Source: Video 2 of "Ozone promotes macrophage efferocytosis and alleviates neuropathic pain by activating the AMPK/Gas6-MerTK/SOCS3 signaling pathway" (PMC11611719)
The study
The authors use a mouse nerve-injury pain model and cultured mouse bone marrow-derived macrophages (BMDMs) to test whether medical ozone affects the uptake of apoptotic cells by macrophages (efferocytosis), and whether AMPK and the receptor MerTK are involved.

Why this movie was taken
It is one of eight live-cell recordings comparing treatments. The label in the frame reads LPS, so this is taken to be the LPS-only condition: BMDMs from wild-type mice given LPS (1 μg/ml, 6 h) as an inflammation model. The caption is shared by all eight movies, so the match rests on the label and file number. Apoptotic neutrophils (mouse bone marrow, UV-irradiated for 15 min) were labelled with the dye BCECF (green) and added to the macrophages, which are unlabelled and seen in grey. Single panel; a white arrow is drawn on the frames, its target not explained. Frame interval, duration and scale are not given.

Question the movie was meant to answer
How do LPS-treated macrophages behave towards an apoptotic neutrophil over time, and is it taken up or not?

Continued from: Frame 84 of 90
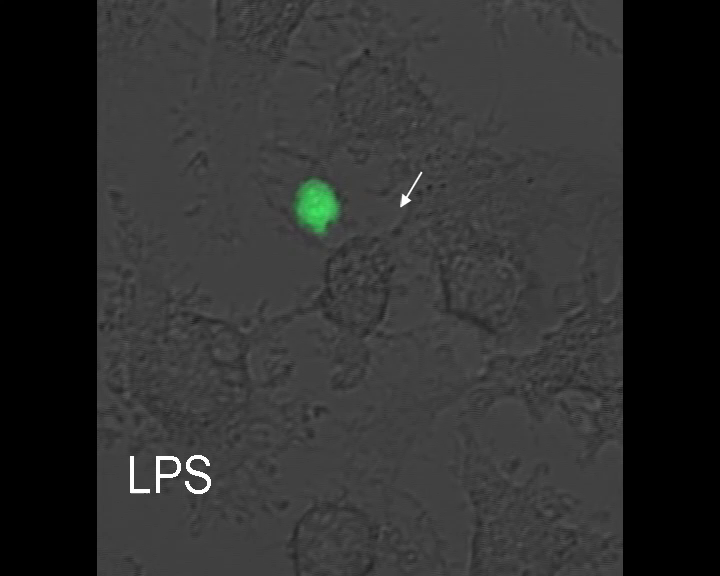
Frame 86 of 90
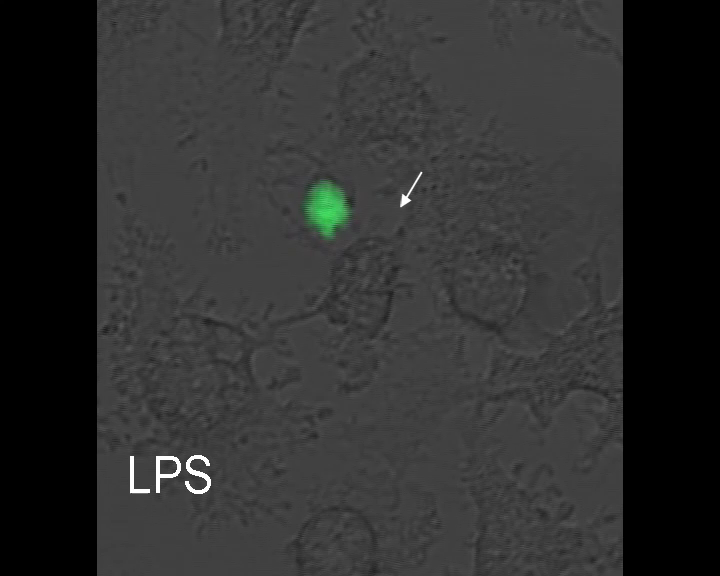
The LPS-treated macrophage keeps its granular body apart from the neutrophil and builds tension on the opposite side, so engulfment is still not under way. The strand toward the opposite neighbour becomes a straighter, darker cord joined to a pointed flank, as expected if actomyosin is pulling on a reinforced attachment. A line appears across the body and ends in short spikes on the flank facing the other neighbour; these may be a surface fold with small filopodia or retraction fibres. The arm at the arrow remains a beaded remnant, and the branched lower foot becomes less distinct.

The neutrophil shifts toward the macrophage's side; about half of this is field drift shared by the surrounding cells, and the rest carries it sideways over the body without closing the gap below. Such independent movement shows that the corpse is not rigidly fixed to the dish. Its labelled peg stands out further, which fits a stretched tether or a rotating bleb. The unlabelled line on the corpse's outer side is broken and faint here, and an arc near it seems to lead toward the neighbour above; neither encloses the corpse. BCECF remains bright and outside the macrophage.

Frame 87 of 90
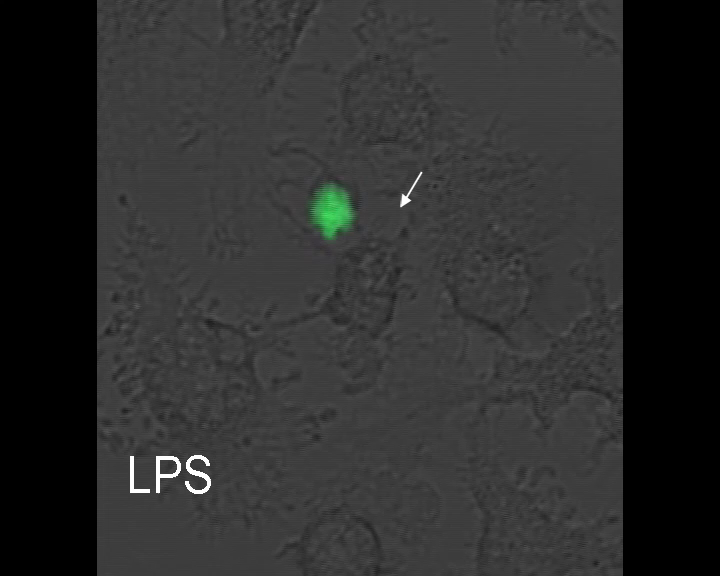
The LPS-treated macrophage changes little over this single frame and still does not engulf the neutrophil. The corpse's small shift is shared by the surrounding cells, so it is again mostly field drift. Its BCECF-labelled peg still points into the gap above the granular body, and the signal stays bright and outside the macrophage.

Thin membrane beside the corpse becomes easier to see. One unlabelled line arches outward from the corpse's top, and another slants down its outer side to just below the peg, toward the macrophage's shoulder. The lower line could edge a thin lamella still linking the two cells, but the pair diverge away from the corpse, so they do not form a closing cup. A focus change may contribute, and which cell owns them is uncertain.

The line across the macrophage's body breaks up, favouring a transient surface fold, while the cord toward the opposite neighbour persists.

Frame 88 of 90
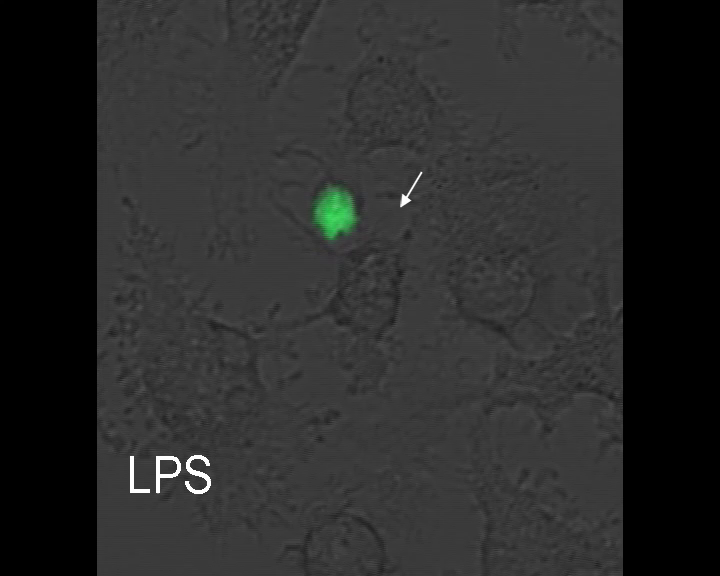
The LPS-treated macrophage keeps the neutrophil at its margin without engulfing it, and one link between the two becomes more plausible again. The unlabelled line on the corpse's outer side is more continuous and runs to just below the labelled peg, where it meets the macrophage's upper shoulder, as it did before the gap widened. Its return at the same place fits a lasting thin process or lamella edge of this cell, which would mean that the gap above the granular body did not end contact. The line still diverges from the corpse higher up, so it is not a cup.

The corpse moves with the field. Its peg looks broader and merges into the body on one side, as a small rotation or slackening tether would produce. BCECF stays bright and outside the macrophage.

The cord toward the opposite neighbour fades in its middle and the lower foot grows fainter, while the macrophage's far flank forms a sharper edge. The unlabelled image is dimming and losing contrast at this point, so the fading is weak evidence for easing tension or retraction.

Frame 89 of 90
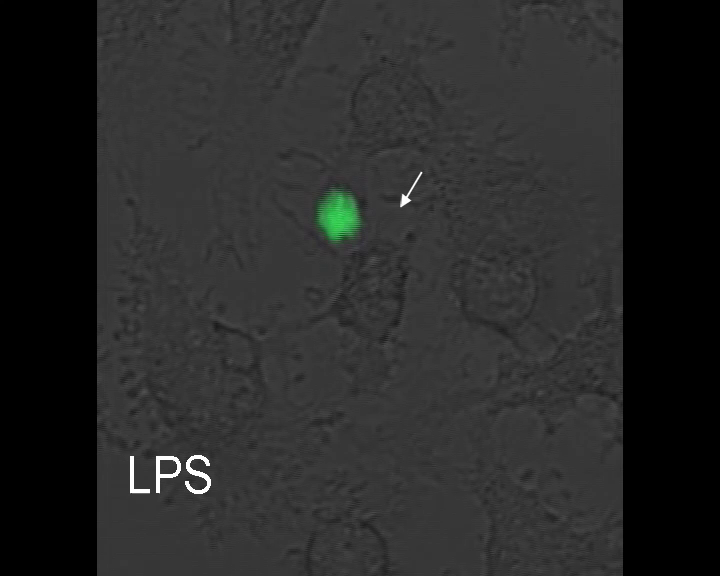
The LPS-treated macrophage changes little over this frame, and the neutrophil remains outside it near the end of the recording. The corpse shifts mostly with the neighbouring cells, again mainly field drift. The notch beside its labelled peg fills in, leaving a blunt taper, so the peg's sharpness probably depends on small rotations or blurring during movement and is a weak guide to tether tension. BCECF remains bright and compact, giving no sign of dye loss or acidification.

The unlabelled line on the corpse's outer side persists below the taper toward the macrophage's shoulder. Its persistence favours a real membrane edge over a passing focus effect, but whether it physically links the two cells is still unresolved. It still diverges from the corpse higher up and does not form a cup.

The macrophage's sharp far flank also persists down to its lower tip, consistent with a cortex held under actomyosin tension, while the foot below stays faint. The cell thus maintains its shape without visibly directing membrane around its target.

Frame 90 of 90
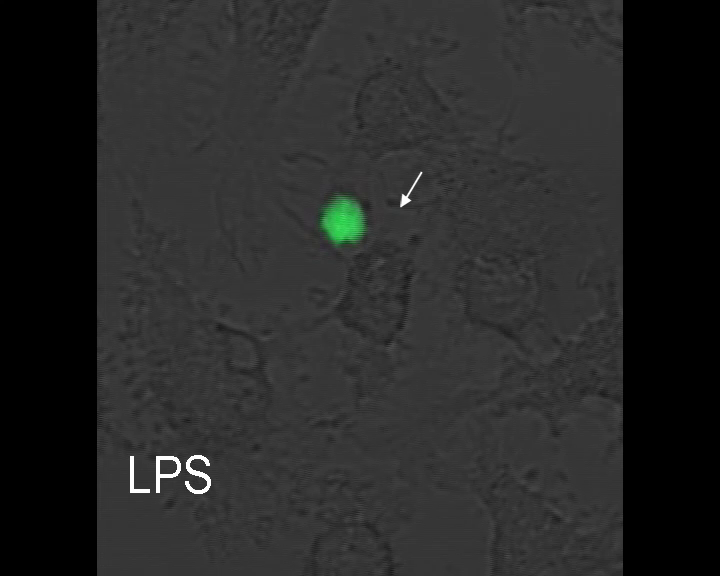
The recording ends with the LPS-treated macrophage still not having engulfed the neutrophil, although the gap between them has narrowed. The corpse moves partly with the field and partly toward the granular body, so it has recovered much of the separation that opened earlier; the widening was not a detachment. Its labelled tip flattens into a blunt, slightly notched base. Such a quick loss of the taper fits rotation or movement blur, so my earlier reading of the sharp peg as a stretched tether is weakened. A thin gap still separates the corpse from the body. The unlabelled line below the corpse is fainter, but the whole unlabelled image has dimmed, so this does not show that the link is lost.

The macrophage's lower margin sharpens and meets the far flank at a pointed tip, suggesting a cortex under tension, although focus may contribute.

Across the movie, prolonged association and active surface remodelling never produce a closed cup, and BCECF stays outside while rising to more than twice its starting level. That fits a failure after binding. Weak MerTK signalling is one candidate, though LPS-treated BMDMs can also take up corpses by Gas6-independent routes (PMC4669813); this movie alone cannot identify the cause or show that LPS is responsible.

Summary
Macrophages clear apoptotic cells by binding "eat-me" signals such as phosphatidylserine, partly through MerTK and its bridging proteins, then driving an actin cup around the corpse. In this movie, the LPS-treated macrophage and a BCECF-labelled apoptotic neutrophil are already side by side at frame 1, and the sequence never proceeds to a closed cup. In frames 4–7 a thin fold from the macrophage briefly skirts one side of the corpse, then draws back. Through frame 43, the macrophage extends and withdraws processes while the neutrophil stays at its upper edge, its labelled bump pointing to the contact. Around frames 60–64, the corpse swings upright about that bump, which suggests a small, flexible tether. The macrophage becomes compact by frame 71; the corpse dips at frame 74 and is back by frame 76, probably by tilting. By frame 84 a gap has opened, mainly because the macrophage rounds up and the corpse lags behind a drift of the field; a thin process from the macrophage's shoulder passes just below the corpse. The gap narrows again by frame 90, with the neutrophil still outside. Its BCECF signal more than doubles over the movie. Frame times are not given, so real rates are unknown.

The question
The LPS-treated macrophage stays beside the neutrophil, and probably binds it, but does not take it up. Association without a cup is clear at frames 1, 39 and 64; at frames 84 and 90, the neutrophil lies outside, next to the granular body. No BCECF appears inside any macrophage in view. In the same study's saline movie, a corpse that starts at the macrophage's edge slides over the cell body by about frame 50 and fades there from about frame 70, so uptake can be recognised in this assay and is absent here, although frame intervals may differ. The movie answers clearly for this pair over the recorded period, but only partly for LPS-treated macrophages in general: it shows one corpse and may end before a late uptake. It cannot show that LPS causes the failure, or whether MerTK or AMPK is involved. In other work, LPS reduced uptake by human macrophages (PMC6001567) but raised Gas6-independent uptake by mouse BMDMs (PMC4669813).

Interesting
First, the neutrophil's BCECF signal rises steadily, to about 2.6 times its starting mean by frames 79–80, and its summed signal rises about as much while its outline keeps nearly the same size. Shrinkage alone would concentrate dye without raising the sum, so it is a poor explanation. Rising cytosolic pH, continuing release of trapped dye, a change of focus depth or detector gain remain possible. Uneaten corpses in the other movies examined keep level or fade, so the rise is not a general feature of the assay. My confidence in a biological cause is low. Ratiometric BCECF imaging with pH calibration and corpses away from macrophages would test it.

Second, the corpse pivots about one labelled bump (frames 60–64) and later moves apart from and back toward the macrophage, suggesting that binding is confined to a small site, perhaps a bleb resting at the base of a macrophage process, and is too local to trigger spreading. In other work, Mer can tether corpses independently of the kinase activity needed to engulf them (PMC4669813). My confidence is moderate for a tether and low for the mechanism. Annexin V, MerTK and actin imaging, with gentle flow to test attachment, would help.

Third, the macrophage repeatedly remodels processes, and once ruffles against the corpse, without wrapping it, so the defect may be in sustained local signalling rather than general motility. My confidence is moderate. Live actin and Rac sensors, with untreated cells and antibody-coated beads as controls, could distinguish these.

